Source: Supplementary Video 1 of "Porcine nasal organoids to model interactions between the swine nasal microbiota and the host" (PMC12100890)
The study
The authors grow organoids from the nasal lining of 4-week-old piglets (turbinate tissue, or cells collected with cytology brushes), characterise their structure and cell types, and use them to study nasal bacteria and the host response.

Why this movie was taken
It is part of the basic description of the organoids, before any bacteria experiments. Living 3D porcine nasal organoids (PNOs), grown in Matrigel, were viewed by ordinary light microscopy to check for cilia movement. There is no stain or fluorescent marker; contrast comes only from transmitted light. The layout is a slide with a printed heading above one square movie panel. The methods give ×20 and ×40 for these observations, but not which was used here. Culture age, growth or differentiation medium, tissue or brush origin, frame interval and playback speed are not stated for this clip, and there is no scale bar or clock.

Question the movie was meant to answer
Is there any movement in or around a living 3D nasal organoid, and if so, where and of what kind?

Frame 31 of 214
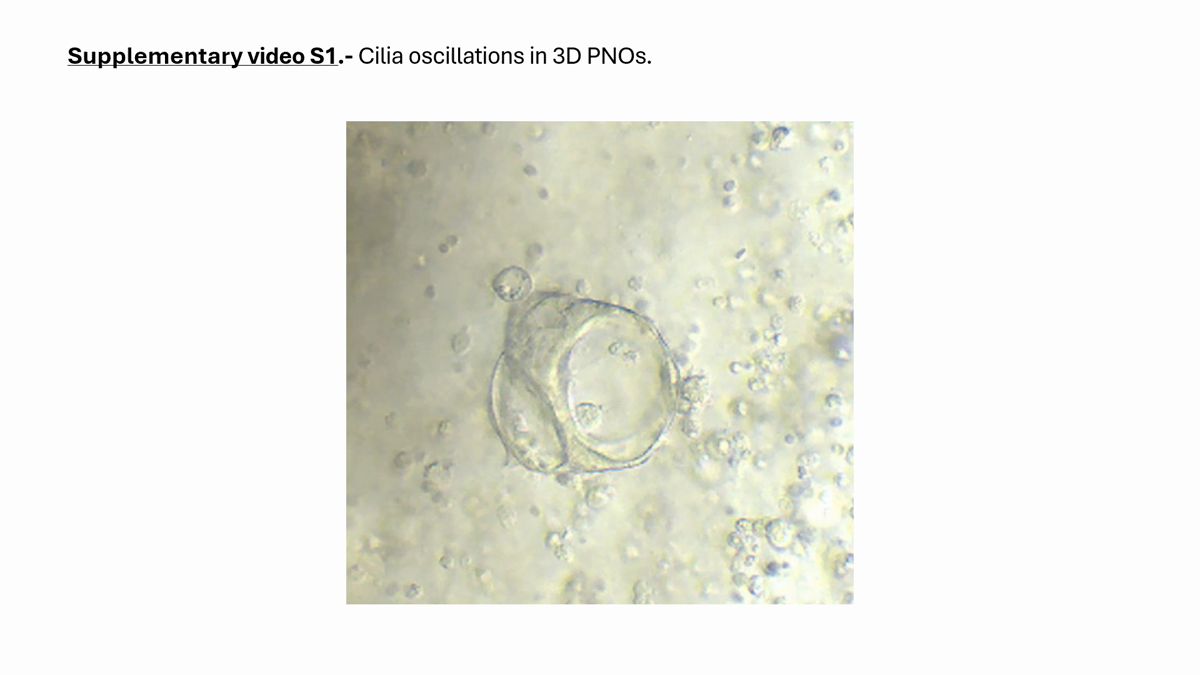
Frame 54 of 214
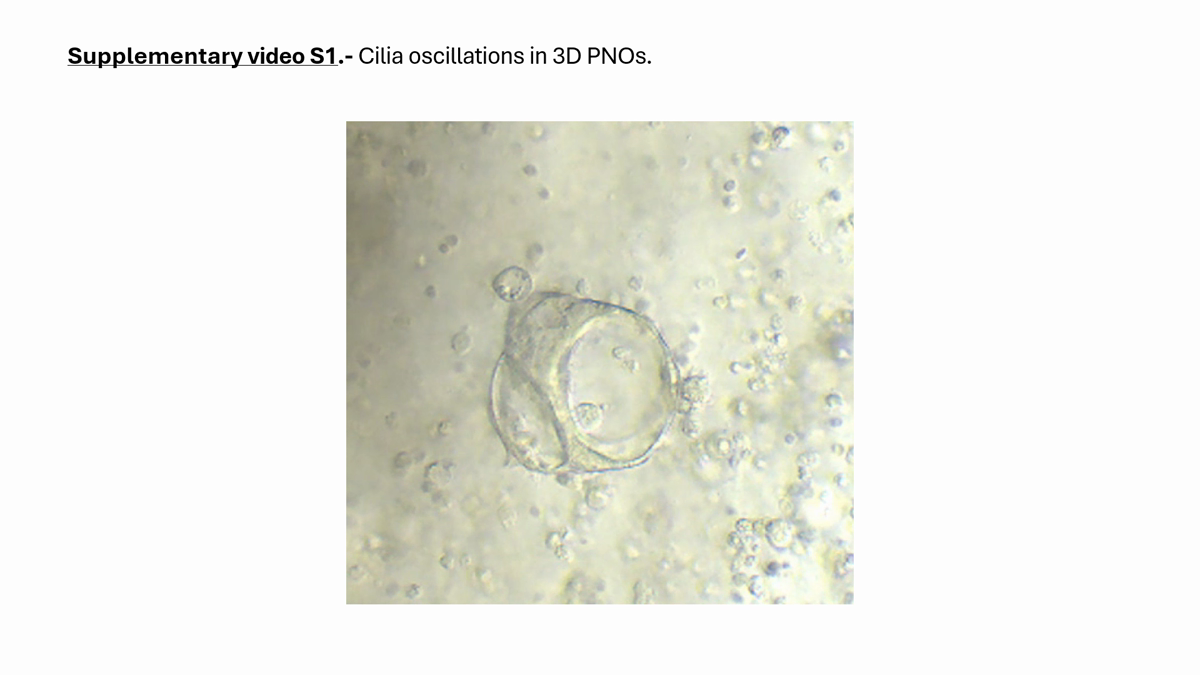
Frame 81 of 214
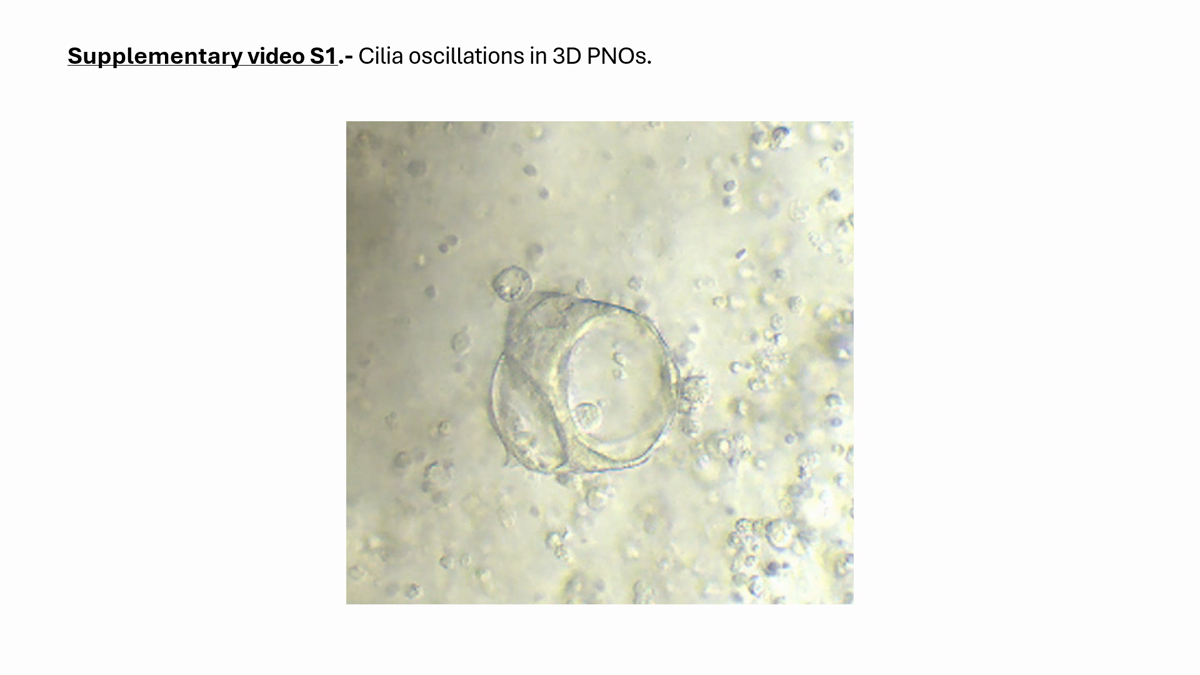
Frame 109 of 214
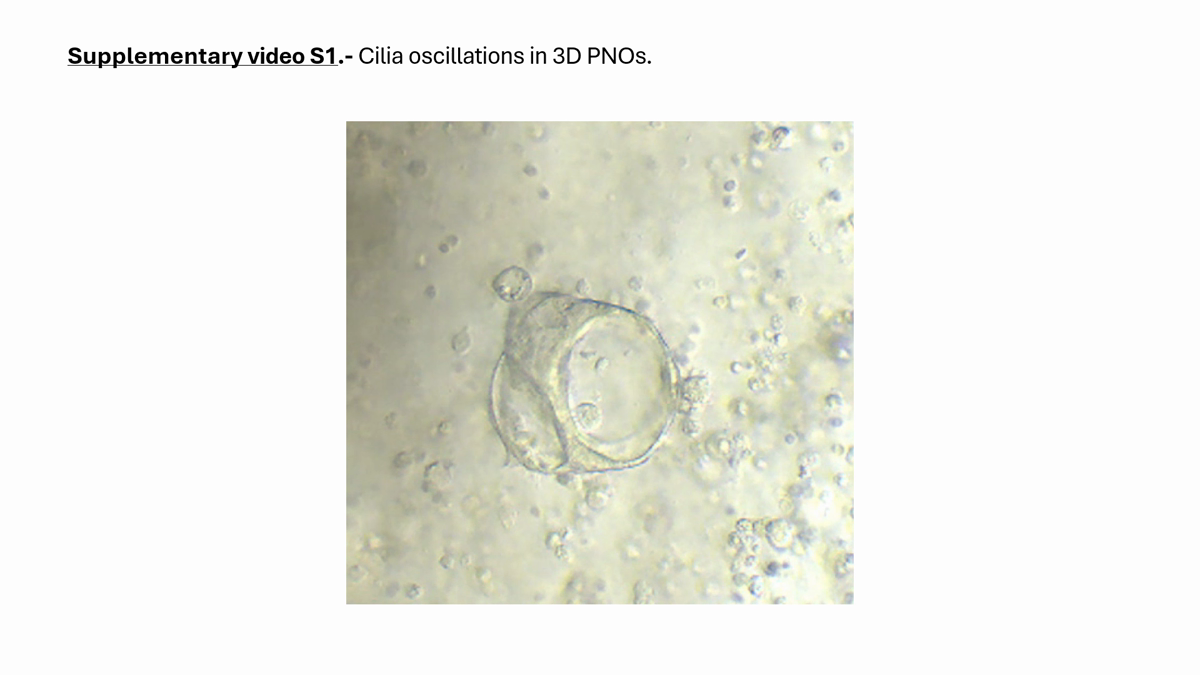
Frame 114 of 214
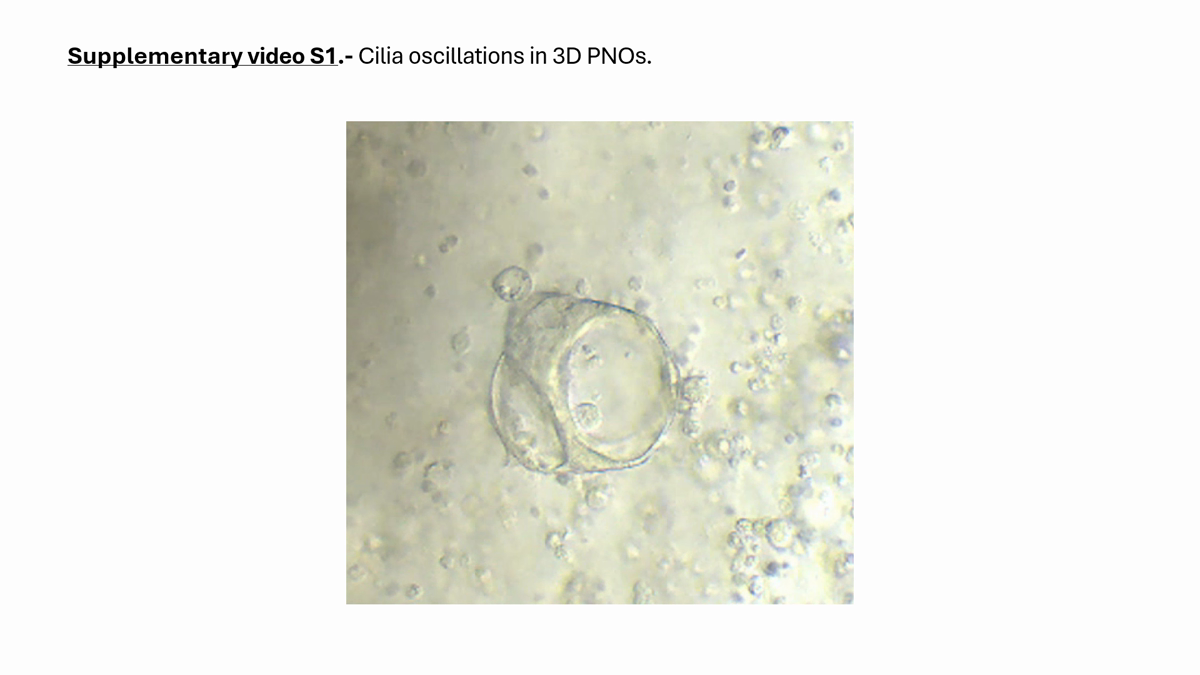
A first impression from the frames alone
One-sided ciliary drive sustains a single, steady eddy in a closed lumen. Frames: the third body completes almost a full loop and the pair follows the same sense: along the septum away from the large cell, over the far end, down the outer side and back. Travel is fastest beside the flickering septum, and no reversal is seen. Inference: the septal cilia share a common effective-stroke direction, so the patch is planar-polarised, and the outer side carries passive return flow. Uncoordinated cilia would flicker equally well but would not be expected to sustain one coherent loop. The circulation is therefore better evidence for functional coordination than the flicker in the heading.

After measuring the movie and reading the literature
Nasal organoid debris circles in two opposite directions
In one living pig nasal organoid, three bodies in the upper part of the fluid-filled cavity circle clockwise beside beating cilia while two in the lower part move the opposite way, so the movie does not show the single one-way eddy that was claimed.

The tests that would settle the cause (stopping the cilia, tracking in depth, staining cell polarity, a second organoid) cannot be run on this clip, and one model test went partly against me. What follows is one organoid and five bodies.

The movie shows a cystic pig nasal organoid with loose bodies in its larger cavity. The septum between two cavities flickers strongly, as beating cilia would. The first reader proposed that these cilia all push one way and drive one eddy.

The upper part of the description holds. Three of three bodies travel clockwise: up along the septum, over, down and back, winding +492, +178 and +325 degrees with no reversed step. They are fastest at the septum (r = -0.63 to -0.79). The stage is still. A third of the file frames are duplicates, which affects speed units, not direction. Ciliary driving is the natural reading, but it is inferred.

Two parts fail. No upper body passes x=86, while the outer wall is near x=125, so the outer third is unsampled. And there is not one eddy: two of two lower bodies go the other way. The small one by the large cell winds -445 degrees, 41 of 41 steps, though its orbit drifts. A faint one farther out makes only a quarter turn, in the same sense; its signal exceeds all 400 null tracks.

This removes the support for a common stroke direction. In an unobstructed two-dimensional disc, one-sign wall driving cannot give a reversed eddy. But opposed driving in that model gets the lower body's septal leg wrong in all five versions, and the faint body right in two of five. The large cell may deflect flow, or drive it if it carries cilia; an unsound obstacle model happened to give the right sign for the lower body and the wrong one for the faint body. A three-dimensional flow could also project as two loops. I put two opposite senses at about 0.75 and opposed septal strokes at about 0.35.

The source paper reports only beating cilia; Figs 1 and 2 show no flow, and the Video Abstract repeats this clip. Directional spin in human airway organoids, attributed to coordinated beating and absent in ciliary dyskinesia, is published (PMC8647008), as is circular luminal movement in human nasal organoids (PMC7349680) and opposed swirls in flat bronchial cultures (PMC5799192). The first reader's claim is thus largely known and partly wrong. What is left as new is small: both senses side by side in one closed lumen, seen once.

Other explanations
1. One common stroke direction with one eddy (first reader). For: 3 of 5 bodies. Against: 2 of 5 bodies. About 0.05 as stated.
2. Common stroke direction, with the lower counter-motion made by the large cell as obstacle, or by cilia on it if it is a shed ciliated cell. For: the lower body stays beside this cell; the rejected obstacle model with uniform driving did give the right downward sign on the lower body's septal leg, +0.29, whereas the disc model did not. Against: that same run predicts the faint body to move down (+0.10) and it moves up; the faint body lies about 30 px beyond the cell's edge; lower septal-side speed (0.34) is about 0.3 of the upper (1.17), large for a passive eddy (inference). Not excluded, about 0.3.
3. A 3D recirculation seen in projection, e.g. floor or roof cilia pushing toward the septum with returns on both sides. For: one focal plane, tracer depth unknown. Against: strongest lumen-side flicker and fastest motion lie at the septal face. About 0.2.
4. Lower body tethered to the large cell. For: it stays near it and its orbit drifts. Against: visible separation, more than one turn without reversal. About 0.08.
5. Convection, stage or focus drift. Against: drift <=0.1 px and flow fastest at the flickering face; no stopped-cilia control. About 0.04.
6. Splice, loop or compression artefact. Duplicated frames exist, but tracks are continuous. About 0.01.
7. Self-propelled bodies. Against: differently sized upper bodies share smooth orbits. The culture is reported Mycoplasma-positive, but nothing ties that to these bodies. About 0.02.

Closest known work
NEAREST: PMC8647008 (opened), human airway organoids: healthy ones show directional mucosal spin 'due to their coordinated ciliary beating', absent in primary ciliary dyskinesia. This already makes the first reader's main inference, with a cilia-defect comparison. Differs: one spin, human, 4-h recordings; no counter-motion in the passages read.
PMC7349680 (opened), human nasal organoids: videos show a circular pattern of movement of fluid and mucus within the lumen. Same: circulation in a closed nasal organoid lumen. Differs: human; no opposed senses in the passages read; its videos were not seen.
PMC5799192 (opened), human bronchial flat cultures: several clockwise and counter-clockwise swirls coexist in one chamber, each over a domain with circular ciliary order. Differs: open flat culture seen from above; here a closed lumen seen from the side.
PMC4720023 (opened): beating cilia in spheroid lumens; incomplete synchrony for one-way flow noted; beads measured in flat culture because flow inside spheroids was hard to measure.
PMC11806626 (opened): beat frequency in nasal organoids; no luminal circulation in the passages read.
PMC7242329 and PMC12030231: abstracts only.
LEFT AS NEW: only that both senses occur side by side in one closed organoid lumen, n = 1.

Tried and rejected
Numerical Stokes model with the large cell as obstacle: speeds above the wall speed near a staircase boundary, judged unsound; its signs are reported under rival 2 because one favours that rival, and its split version with the obstacle gave the wrong sign for the lower septal leg. Exact disc model: kept for its sign result only; its misses are stated. First Video Abstract match failed, redone in a check. First null for the faint body was marginal, probably because null tracks reached the noisy wall; the null confined to the lumen, leaving out the body, separated clearly. Septal kymographs did not resolve stroke direction. Beat frequency not attempted: frame rate unknown, frames duplicated. Final literature search not run.

